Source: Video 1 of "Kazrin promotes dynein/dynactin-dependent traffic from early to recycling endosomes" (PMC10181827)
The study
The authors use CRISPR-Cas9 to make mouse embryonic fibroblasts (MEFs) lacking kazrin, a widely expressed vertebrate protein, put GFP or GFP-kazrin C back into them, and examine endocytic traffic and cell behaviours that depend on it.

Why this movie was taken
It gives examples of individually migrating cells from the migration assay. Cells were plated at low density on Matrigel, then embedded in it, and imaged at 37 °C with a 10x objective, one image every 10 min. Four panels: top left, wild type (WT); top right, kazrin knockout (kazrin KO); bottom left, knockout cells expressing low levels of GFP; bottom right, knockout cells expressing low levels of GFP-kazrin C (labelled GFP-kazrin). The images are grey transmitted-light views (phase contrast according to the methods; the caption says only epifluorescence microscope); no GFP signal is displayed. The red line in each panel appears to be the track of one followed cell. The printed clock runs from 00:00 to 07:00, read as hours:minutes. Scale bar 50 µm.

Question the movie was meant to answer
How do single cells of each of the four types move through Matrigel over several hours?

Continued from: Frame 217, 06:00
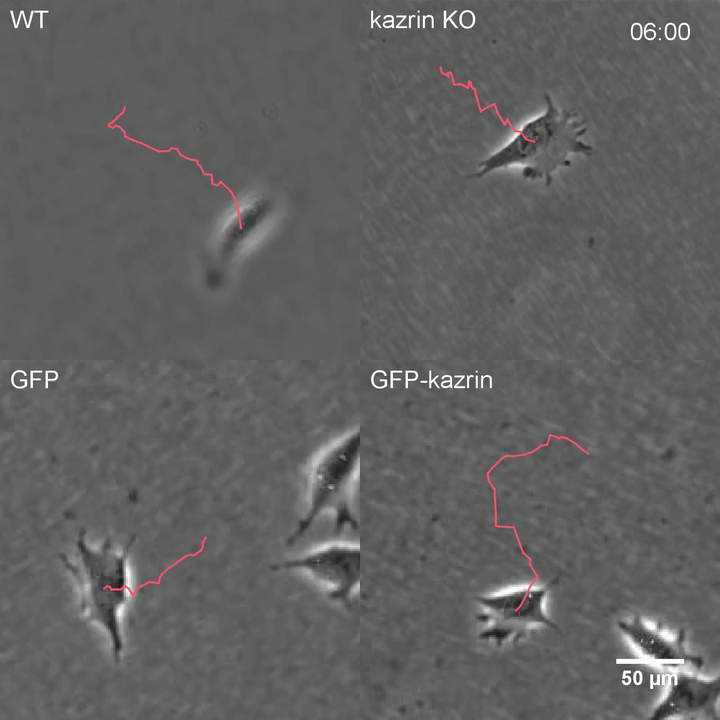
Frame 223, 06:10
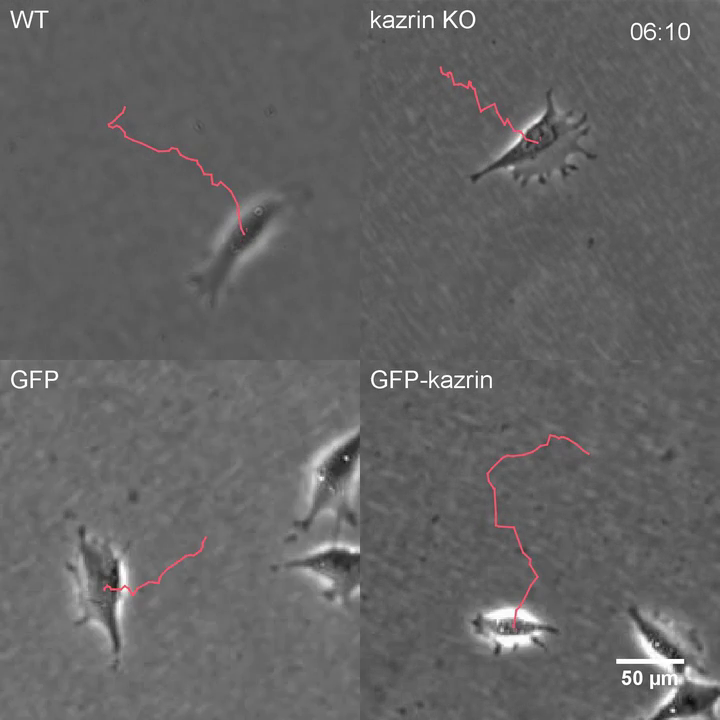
The GFP-kazrin cell releases its rear again and hauls its body about 13 µm toward a front that advances much less. Both trailing corners and the faint retraction fibre disappear, and the body narrows to a compact spindle under a strong halo, as expected if actomyosin contraction follows de-adhesion. The lobed margin shrinks to a few short pegs, probably remaining adhesions. Steady advance and stretch-and-release therefore alternate in this cell.

The knockout cell gains only about 2–4 µm, but its front persists as a smoother, thin fan rimmed with spikes. Its tail stays attached, so it is probably loading tension between the two.

The GFP cell does not travel. Spikes at one end merge into a taper opposite its tail, making a spindle about 100 µm long, probably held between opposing anchors.

The WT cell gains about 4–5 µm and shows a broad, forked end, though better focus may simply reveal it.

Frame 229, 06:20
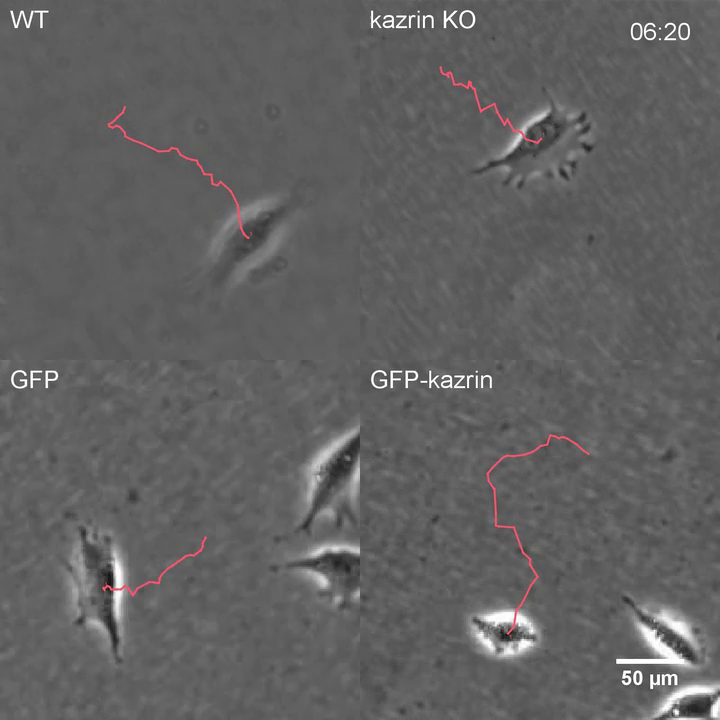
The GFP-kazrin cell keeps contracting after its rear release, but gains only about 6 µm, so most of this step is loss of spread rather than travel. One side process draws in, the end-to-end length falls from about 60 to 45 µm, and the pegs on its front shrink to stubs. A bright halo now rings the cell, as expected for a thicker body. Probably the front adhesions are also letting go, leaving little to pull against. Early mitotic rounding is possible, but the tapered ends are still attached, and this cell has respread from similar shapes before.

Its nearest neighbour also draws in its thin margin and becomes a spindle, separating from a second cell it seemed to touch at 06:10; contact-triggered retraction is possible.

The knockout cell keeps its spiked fan and thins one corner process, yet gains only 3–4 µm with its tail still attached. The GFP cell stays put as its tapered end reopens into a blunt, spiky one, so that taper was short-lived. The WT cell drifts about 4 µm; defocus hides its ends.

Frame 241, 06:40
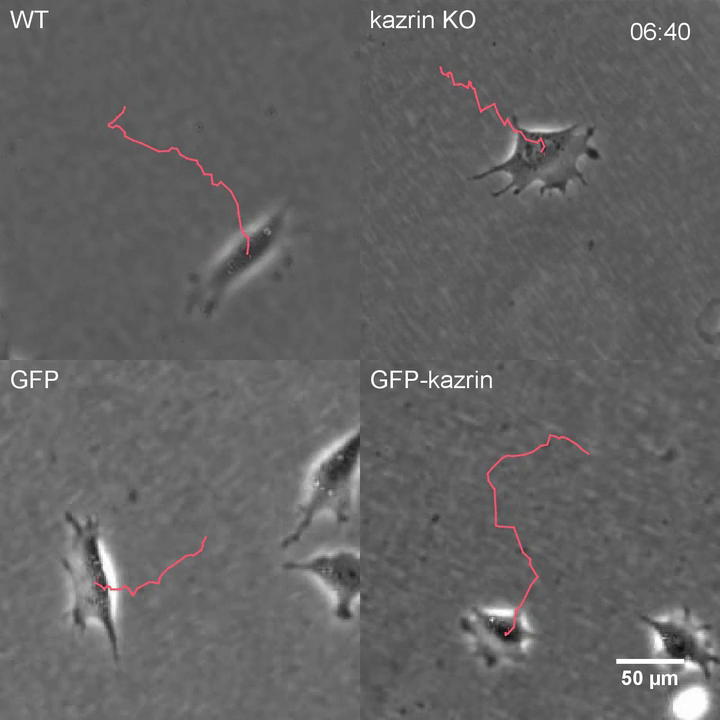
The GFP-kazrin cell respreads rather than dividing, which argues against the mitotic rounding I raised at 06:20. By 06:30 it pushes out blunt, spiky protrusions; by 06:40 a thin, lobed margin lies opposite a smooth rear. The body gains only about 3 µm, so it is probably rebuilding adhesions before pulling again. Its neighbour also regrows spikes. The second cell nearby has become a bright sphere by 06:30 and is slightly oval by 06:40: mitotic rounding or detachment are both possible.

The WT cell gains about 10 µm at an even pace, broadside as a slim spindle. Clearer focus reveals a forked end and dark tips ahead of its flank, probably front adhesions.

The GFP cell resumes its earlier heading for about 7 µm, restoring a thin sheet ahead of a smooth rear, so its stall was a pause.

The knockout cell shifts about 6 µm while flattening. It gains a rear corner, and its fan edge becomes scalloped between spikes, as if contracting between anchors.

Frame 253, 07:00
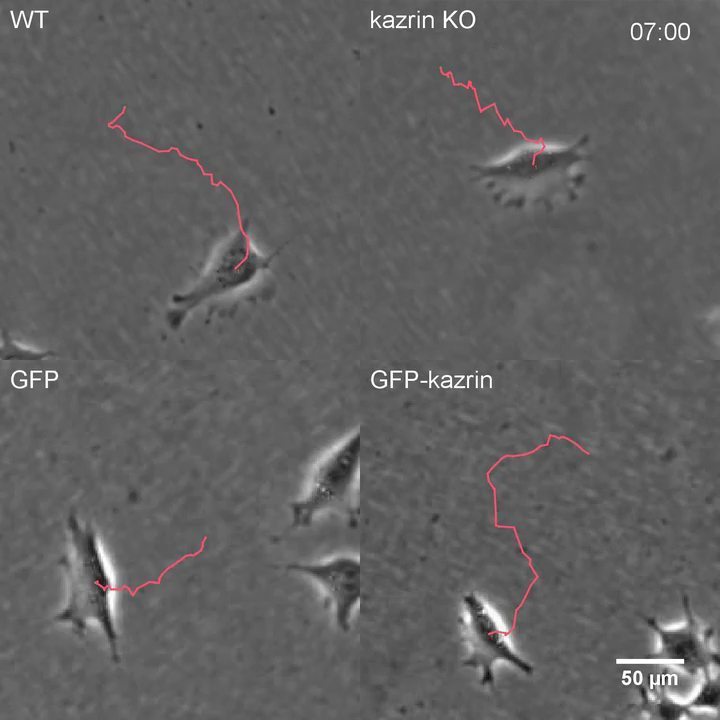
Three of the four cells end with an active broad front. The knockout cell draws its new rear corner into a smooth edge and becomes a crescent behind a knobbed fan, moving about 8–11 µm, mostly before 06:50. The GFP-kazrin cell converts its rebuilt adhesions into about 12 µm of broadside travel, also mostly before 06:50. The WT cell spreads a lobed margin, then withdraws its rear lobe and advances about 14 µm toward its forked end, mostly after 06:50, as expected if rear release frees the body. The GFP cell stalls, its sheet still in place.

The rounded cell near the GFP-kazrin cell breaks into a two-lobed bright shape at 06:50 and by 07:00 leaves dark, flattening masses on both sides of a paler centre. The study's movie of dividing fibroblasts shows the same series, from sphere to elongated body to two dark halves, so division is now the likelier reading, though crowding and the edge of the field leave it unconfirmed.

Over seven hours, net displacement is about 145 µm for WT and 150 for GFP-kazrin, against 100 for knockout and 90 for GFP. This fits kazrin supporting efficient migration, although the GFP-kazrin path curves strongly and single chosen cells cannot prove it. Kazrin-lacking cells still build fronts and hold a fairly straight course, so the shortfall in these two cells is in speed rather than steering.

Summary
These fibroblasts crawl by extending protrusions, anchoring them and pulling the body forward, so travel depends on which anchors hold and which let go. At the start (00:00) all four cells are attached, without a clear travel direction. By 02:10 the knockout cell is a spindle stretched between two ends, only about 20 µm from its origin, with a thin protrusive sheet along one flank. After those ends withdraw, that flank spreads into a fan and the body moves into it (03:10–03:30); it ends as a crescent behind a broad front at 07:00. The WT cell first moves toward a lateral front, reverses at 01:40, then advances after rear release (02:30–02:40) and with new lateral fronts. The GFP cell keeps a thin sheet ahead of a smooth rear for much of 02:20–05:00, but moves slowly and stalls repeatedly. The GFP-kazrin cell alternates sudden rear release (near 04:00, 04:40 and 06:10) with steadier advance on a broad front (05:00–05:40). Roles for actin, integrins and actomyosin are inferred from general fibroblast biology.

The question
All four cells move intermittently, stretching, anchoring and releasing, often broadside to their long axes. The tracks at 07:00 show net displacements of about 145 µm (WT), 150 (GFP-kazrin), 100 (knockout) and 90 (GFP). Path lengths are roughly 190, 240, 110–130 and 110 µm, or about 27, 34, 17 and 15 µm per hour; the knockout value allows for vertical jitter of its field. The kazrin-containing cells therefore travelled faster and farther, consistent with rescue. Straightness does not separate the genotypes in that way: the knockout and GFP cells drift fairly steadily in one direction, and the GFP-kazrin track curves most. The movie answers descriptively how these cells moved, but only partly how the genotypes differ: one chosen cell each, with neighbours and focus loss.

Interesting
1. The kazrin-lacking cells are slow rather than disoriented. The knockout track looks saw-toothed, but its field jumps vertically by up to about 6 µm between images, as much as the cell moves; with that removed, the body shows no clear backward steps. Kazrin loss might therefore limit how often fronts become travel rather than which front is chosen. Low confidence, with two cells. In other fibroblasts, losing an integrin-recycling factor abolished steering along a fibronectin gradient but left speed and persistence intact (PMC5089861), so the two need not change together. Test with stage-corrected speed, turning angles and mean-squared displacement across many cells, imaged every minute.

2. Anchored ends seem to limit travel. The knockout cell advances after its ends withdraw, and the GFP-kazrin body jumps when its rear lets go. Kazrin might affect adhesion turnover, perhaps through integrin recycling. The mechanical link is moderately supported; the kazrin link is speculative. Test with labelled paxillin, traction force measurements and integrin recycling assays, comparing knockout and rescue.

3. Cells near the GFP-kazrin cell round up in two different ways. The first neighbour is spherical in one image (01:10) and respreads as one cell, which suits transient de-adhesion; partial loss of adhesion can make interphase cells round through actomyosin (PMC10165398). The crowded cell stays bright and round from 06:30, becomes two-lobed by 06:50 and leaves two dark masses by 07:00, a sequence like the divisions filmed in the same study. Respreading of the first is fairly clear; division of the second is likely but unconfirmed. Test with a nuclear marker and by comparing isolated with touching cells.

